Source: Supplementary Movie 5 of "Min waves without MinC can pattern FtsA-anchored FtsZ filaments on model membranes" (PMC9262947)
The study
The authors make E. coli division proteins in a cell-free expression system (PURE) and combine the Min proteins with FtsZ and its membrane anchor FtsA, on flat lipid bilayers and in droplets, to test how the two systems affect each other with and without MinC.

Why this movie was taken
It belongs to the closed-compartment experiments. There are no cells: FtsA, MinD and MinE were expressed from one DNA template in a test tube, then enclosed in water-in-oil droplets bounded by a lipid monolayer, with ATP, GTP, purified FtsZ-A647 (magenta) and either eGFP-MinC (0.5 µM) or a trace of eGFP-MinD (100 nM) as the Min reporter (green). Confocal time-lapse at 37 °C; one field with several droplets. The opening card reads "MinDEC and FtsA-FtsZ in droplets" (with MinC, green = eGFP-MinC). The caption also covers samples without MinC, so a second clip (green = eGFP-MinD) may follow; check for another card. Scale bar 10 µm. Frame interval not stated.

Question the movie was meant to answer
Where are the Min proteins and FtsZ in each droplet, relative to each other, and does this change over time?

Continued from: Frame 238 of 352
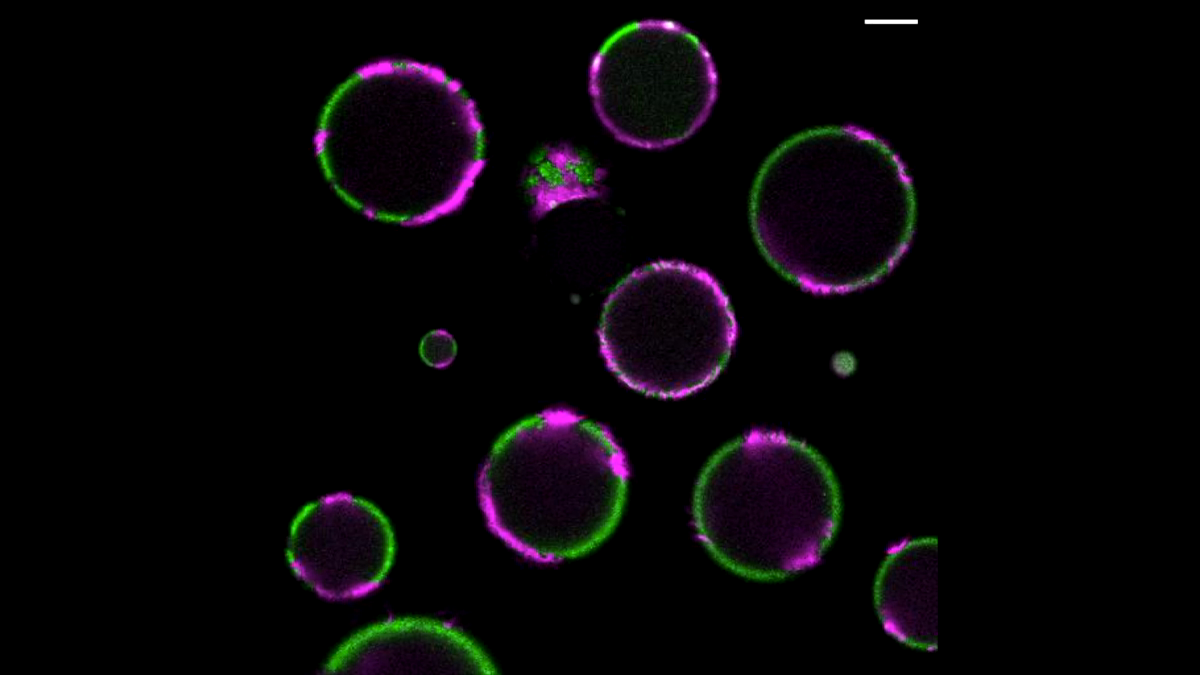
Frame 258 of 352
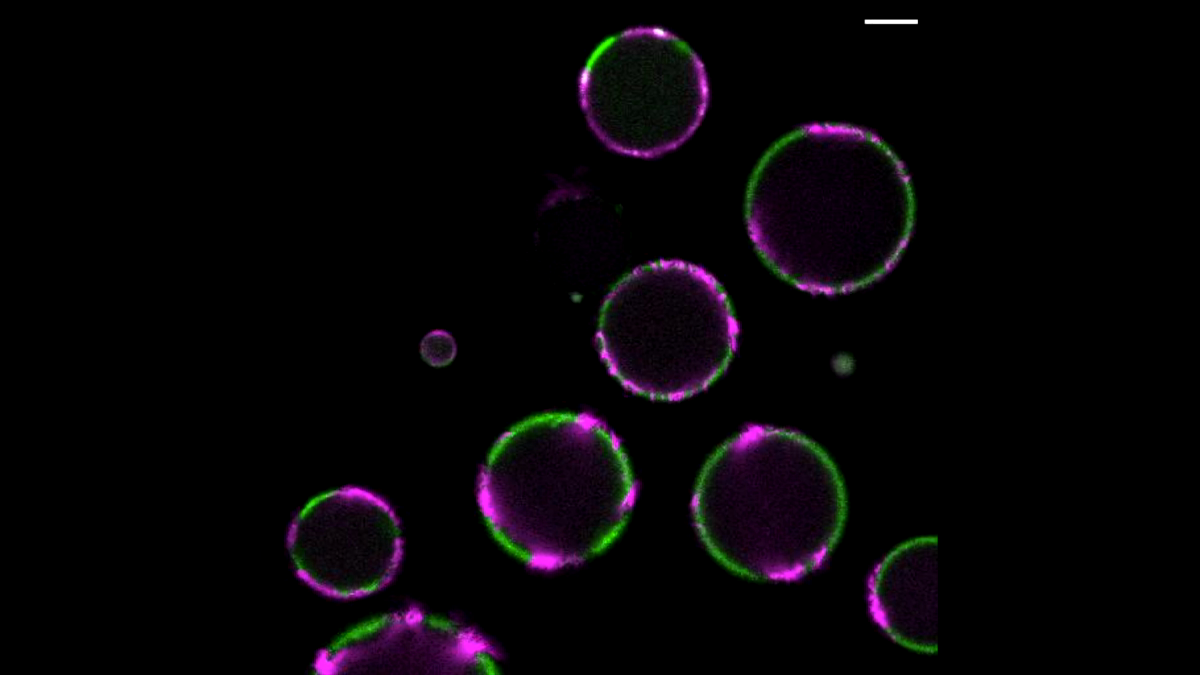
MinDE continues to reshape the FtsZ layer without MinC, and where MinD withdraws, FtsZ spreads. In the lower-left droplet, the two long MinD arcs shrink to a short upper-left arc and a faint stretch at the bottom, while FtsZ extends along both flanks. In the tiny droplet, MinD shrinks to the left side and then fades as FtsZ comes to line most of the rim; a spot bright for both proteins that passes along the rim is probably an aggregate. MinE-driven release probably frees this membrane for FtsA–FtsZ.

MinD can also break into FtsZ: in the droplet below the centre, it fills the middle of the long lower-left FtsZ arc, leaving patches at the left and bottom. FtsZ returns to the bottom-edge droplet step by step. A small tuft first splits the MinD layer at the apex, then thickens as dense patches spread on both flanks and the MinD arcs between them shorten. The upper-right droplet, static earlier, gains FtsZ along its top and lower left, whereas the top droplet's MinD arc persists.

In the large upper-left droplet, MinD advances over the top into FtsZ before the droplet leaves the optical section. The surface-cut droplet leaves as well, so these disappearances are not protein loss.

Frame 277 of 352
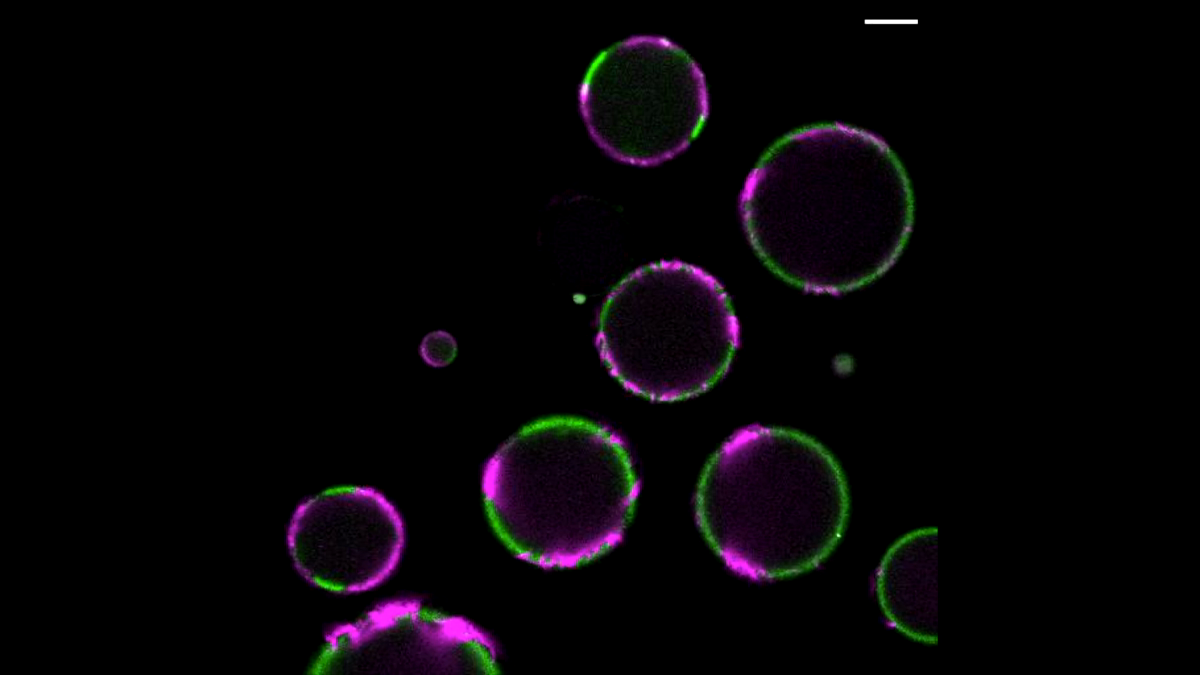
MinDE keeps remodelling FtsZ without MinC, and some domains travel along the membrane. In the lower-right droplet, the bottom FtsZ patch slides clockwise to the lower left, with MinD filling behind it, while the top patch extends slightly the other way, onto the upper left. Two patches approaching each other cannot be droplet rotation. In the upper-right droplet, the new lower-left FtsZ patch climbs clockwise to the upper left and again leaves MinD behind it. In the droplet below the centre, MinD fades from the lower right and FtsZ extends into the vacated arc, while MinD thickens at the lower left and FtsZ shifts up the left flank. Local MinE-driven release probably frees membrane on one side of a patch while MinD rebinding closes the other.

MinD can also re-enter FtsZ-lined membrane: a short, bright arc appears and grows on the lower right of the top droplet, almost opposite its persistent arc and near where a brief arc lay when this sample first appeared. The droplet at the right edge loses most of its left FtsZ patch to a thin MinD layer, though it drifts slightly. In the lower-left droplet, FtsZ closes over the right flank, leaving two short MinD arcs. The central mixed droplet stays fixed.

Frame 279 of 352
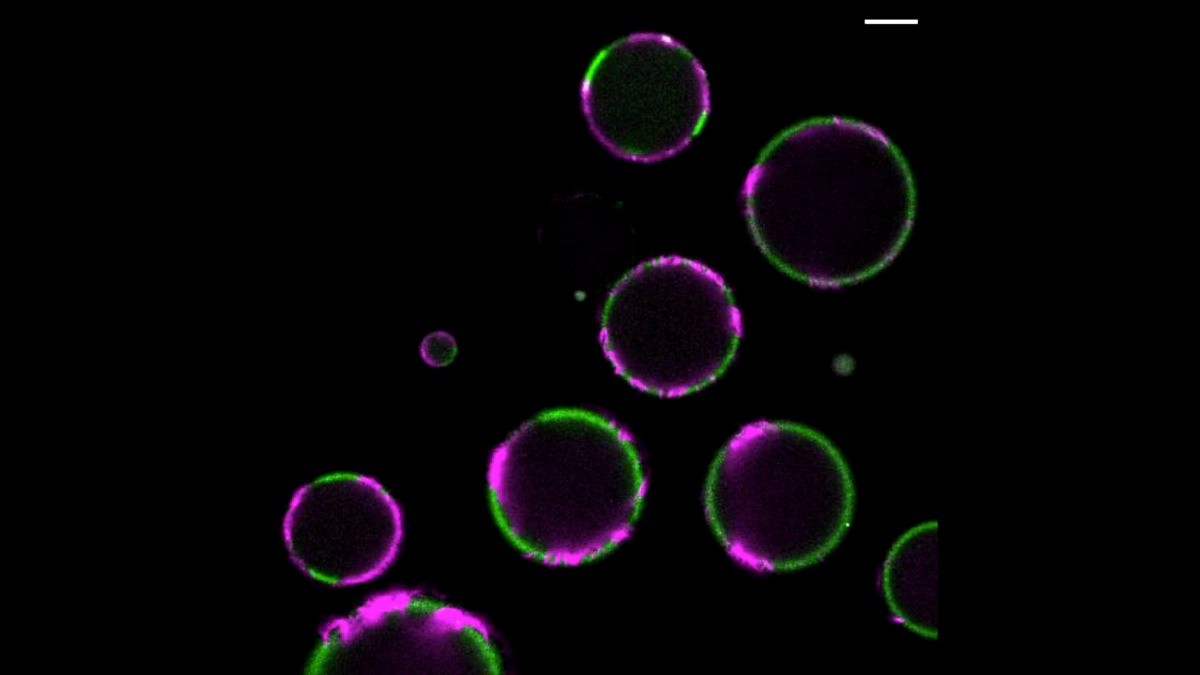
The MinDE and FtsA–FtsZ domains largely keep their places over this two-frame step, although most of the large droplets drift slightly. Opposing MinD arcs persist in the top and lower-left droplets, and both thick FtsZ patches remain in the lower-right droplet. The domains travel with their own droplet, so drift of the compartments does not by itself redistribute the proteins.

The droplet below the centre may show a small continuation of its earlier change. MinD at the lower left reaches slightly further along both flanking FtsZ borders, while the FtsZ spots on the upper right stay put, which does not fit rigid rotation. MinD rebinding may be nibbling at the FtsZ edges, but the shift is close to what drift and a changed optical section could produce.

Rearrangement without MinC is therefore slow compared with this interval, probably because net change is confined to domain borders even if molecules exchange faster within them.

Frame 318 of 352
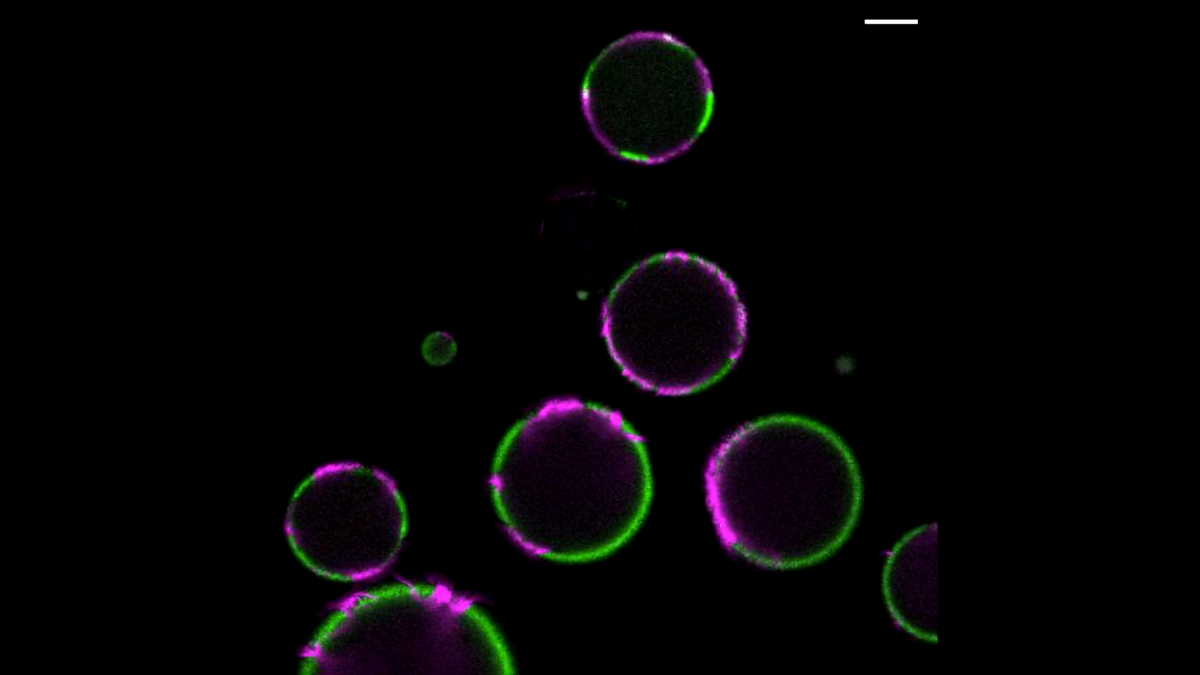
MinDE clears and re-forms FtsZ domains without MinC, extensively enough to invert much of a droplet's pattern. In the droplet below the centre, MinD invades the bottom and lower-right FtsZ patch and splits the thick left one into two fragments. MinD then fades from the top, and FtsZ spreads into it from the upper fragment, building a dense cap there; a faint patch at the bottom is followed by FtsZ at the lower left. The lower fragment on the left barely moves meanwhile, so rotation alone cannot explain this. FtsZ can thus recolonise membrane from an existing patch.

The tiny droplet switches from mostly FtsZ-lined to MinD-lined and stays so until a faint FtsZ spot returns. In the lower-right droplet, the two converging FtsZ patches join into one left arc as the MinD between them disappears. MinD also starts a third arc at the bottom of the top droplet while its upper-left arc shortens.

The upper-right droplet passes out of the optical section, and its last, surface cuts show a band of filamentous FtsZ beside broad MinD, so the domains are areas of membrane rather than features of the rim alone. MinD breaks up the thick FtsZ layer in the bottom-edge droplet, leaving ragged tufts, probably bundles that resist removal. The central mixed droplet gains a longer MinD arc at its lower right, so it is slow rather than frozen.

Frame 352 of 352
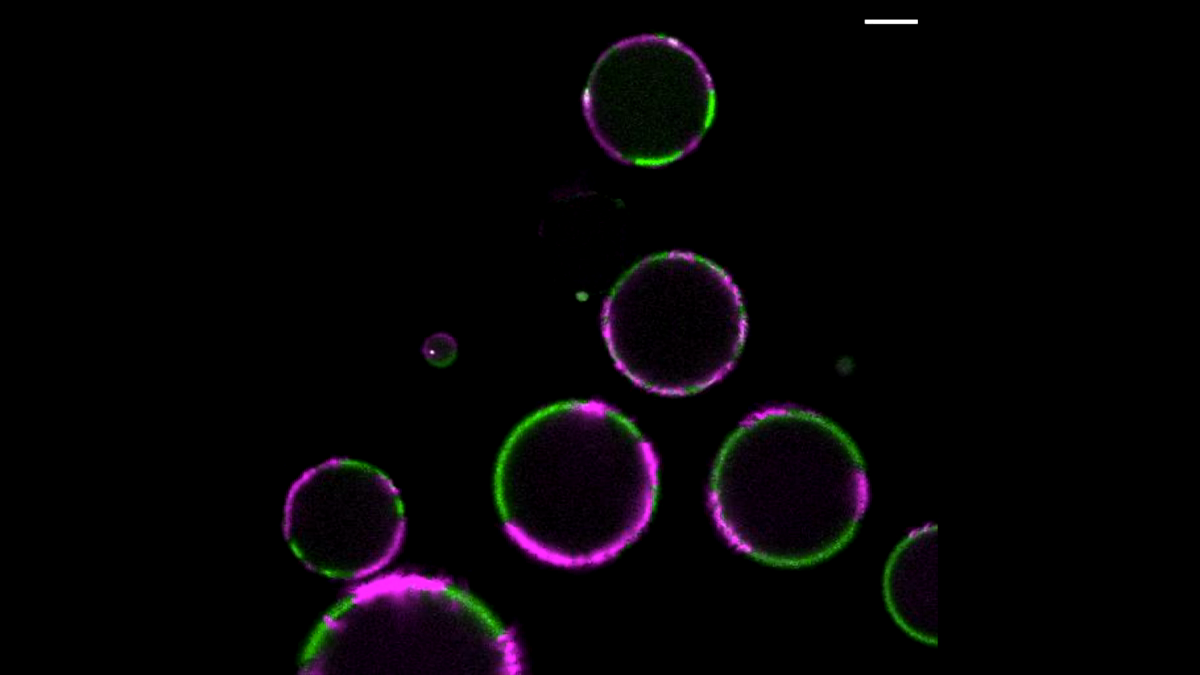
MinDE drives another near-inversion without MinC, and FtsZ merges into large domains as it refills the vacated membrane. In the droplet below the centre, MinD thins along the bottom and lower right before FtsZ becomes dense there. FtsZ then appears on the lower right and joins the lower-left patch in one long arc. Meanwhile MinD consolidates on the upper left and removes the small left patch that had resisted earlier. Coordinated release and rebinding, rather than rotation, probably explains this, since the top FtsZ cap survives.

In the lower-right droplet, a new FtsZ patch arises on the upper right and travels over the top to the upper left, while another forms on the right and the old left arc shrinks. FtsZ tufts on the bottom-edge droplet fill into a thick cap, so FtsZ can rebuild after fragmentation.

The top droplet's long-lived upper-left MinD arc nearly disappears as its bottom arc lengthens. MinDE alone can therefore sweep FtsZ; any contribution of MinC to speed or sharpness remains unmeasured here.

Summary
MinD binds the droplet monolayer in its ATP form, and MinE triggers hydrolysis and releases it. FtsA anchors FtsZ filaments to the same membrane. MinC, when present, rides on MinD. The time interval is not stated and each image is held for about two frames, so times are frame numbers.

With MinC (first viewed at frame 47), MinD–MinC and FtsZ already occupied alternating domains. By frame 92, FtsZ was filling membrane that MinC had left and disappearing where MinC returned. Between frames 47 and 176, one 7.5 µm droplet circulated clockwise about twice, roughly 62 frames per circuit, with FtsZ refilling after a short bare gap. In a 13 µm droplet, FtsZ spread one way and then doubled back beside an anchored MinC arc. The largest complete droplet and the speckled chain hardly changed.

A card at frame 177 introduced the MinC-free sample. MinD and FtsZ were again segregated at frame 223. MinD withdrawal preceded FtsZ spreading by frame 236, FtsZ patches travelled in at least two droplets by 277, and patterns nearly inverted in one droplet by 318 and again by 352. MinDE turnover probably exposes membrane for FtsA–FtsZ, then crowds it off or pushes it aside on rebinding. In other work, MinDE redistributes unrelated membrane proteins without needing MinC [PMC6158289].

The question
Min proteins and FtsZ occupy mostly complementary domains of the droplet membrane, and in many droplets these domains change over time. With MinC, frames 47 and 137 show segregation, and frames 92–176 show replacement, circulation and back-and-forth movement. Without MinC, frame 223 shows segregation, and frames 236, 277, 318 and 352 show rearrangement and local travel. Complementarity is weaker in speckled or finely mixed droplets.

The movie answers the question clearly for location and for the existence of change. It answers only partly how the change occurs: one optical section, drift and unknown intervals limit wave tracking, and MinC's effect on speed or sharpness cannot be judged from different droplets and reporters. No stable midcell-like FtsZ band was established.

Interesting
First, neighbouring droplets with MinC behave differently. A 7.5 µm droplet circulates, a 13 µm one moves back and forth, a 5 µm one swings only within its MinC side, and one about 39 µm across stays nearly fixed. Size alone does not explain this, since other droplets of 8–20 µm are also nearly static. In other droplet work without FtsZ, MinE level and compartment size affect the choice between travelling and standing waves [PMC9177070]. The difference is clear, its cause uncertain. Measuring protein content per droplet, then varying MinE, would test it.

Second, thick FtsZ patches without MinC can be cleared (bottom-edge droplet, frame 236), rebuilt by 277, broken into ragged tufts by 318 and rebuilt as a thick cap by 352. Bundling may slow MinD invasion. I am fairly sure of the clearing and regrowth, which proceed step by step, less of the bundling. Three-dimensional imaging, FtsZ photobleaching and varied crowding or magnesium would help.

Third, MinD arcs come and go inside FtsZ-lined membrane of the top droplet. One on the lower right at frame 223 is gone by 236 and returns by 277, another starts at the bottom by 318, and the old upper-left arc has nearly gone by 352. FtsZ-rich membrane may therefore still admit MinD nucleation. I am fairly sure arcs appear, but they could enter from outside the section. Fast volumetric imaging at several FtsA densities would distinguish these.

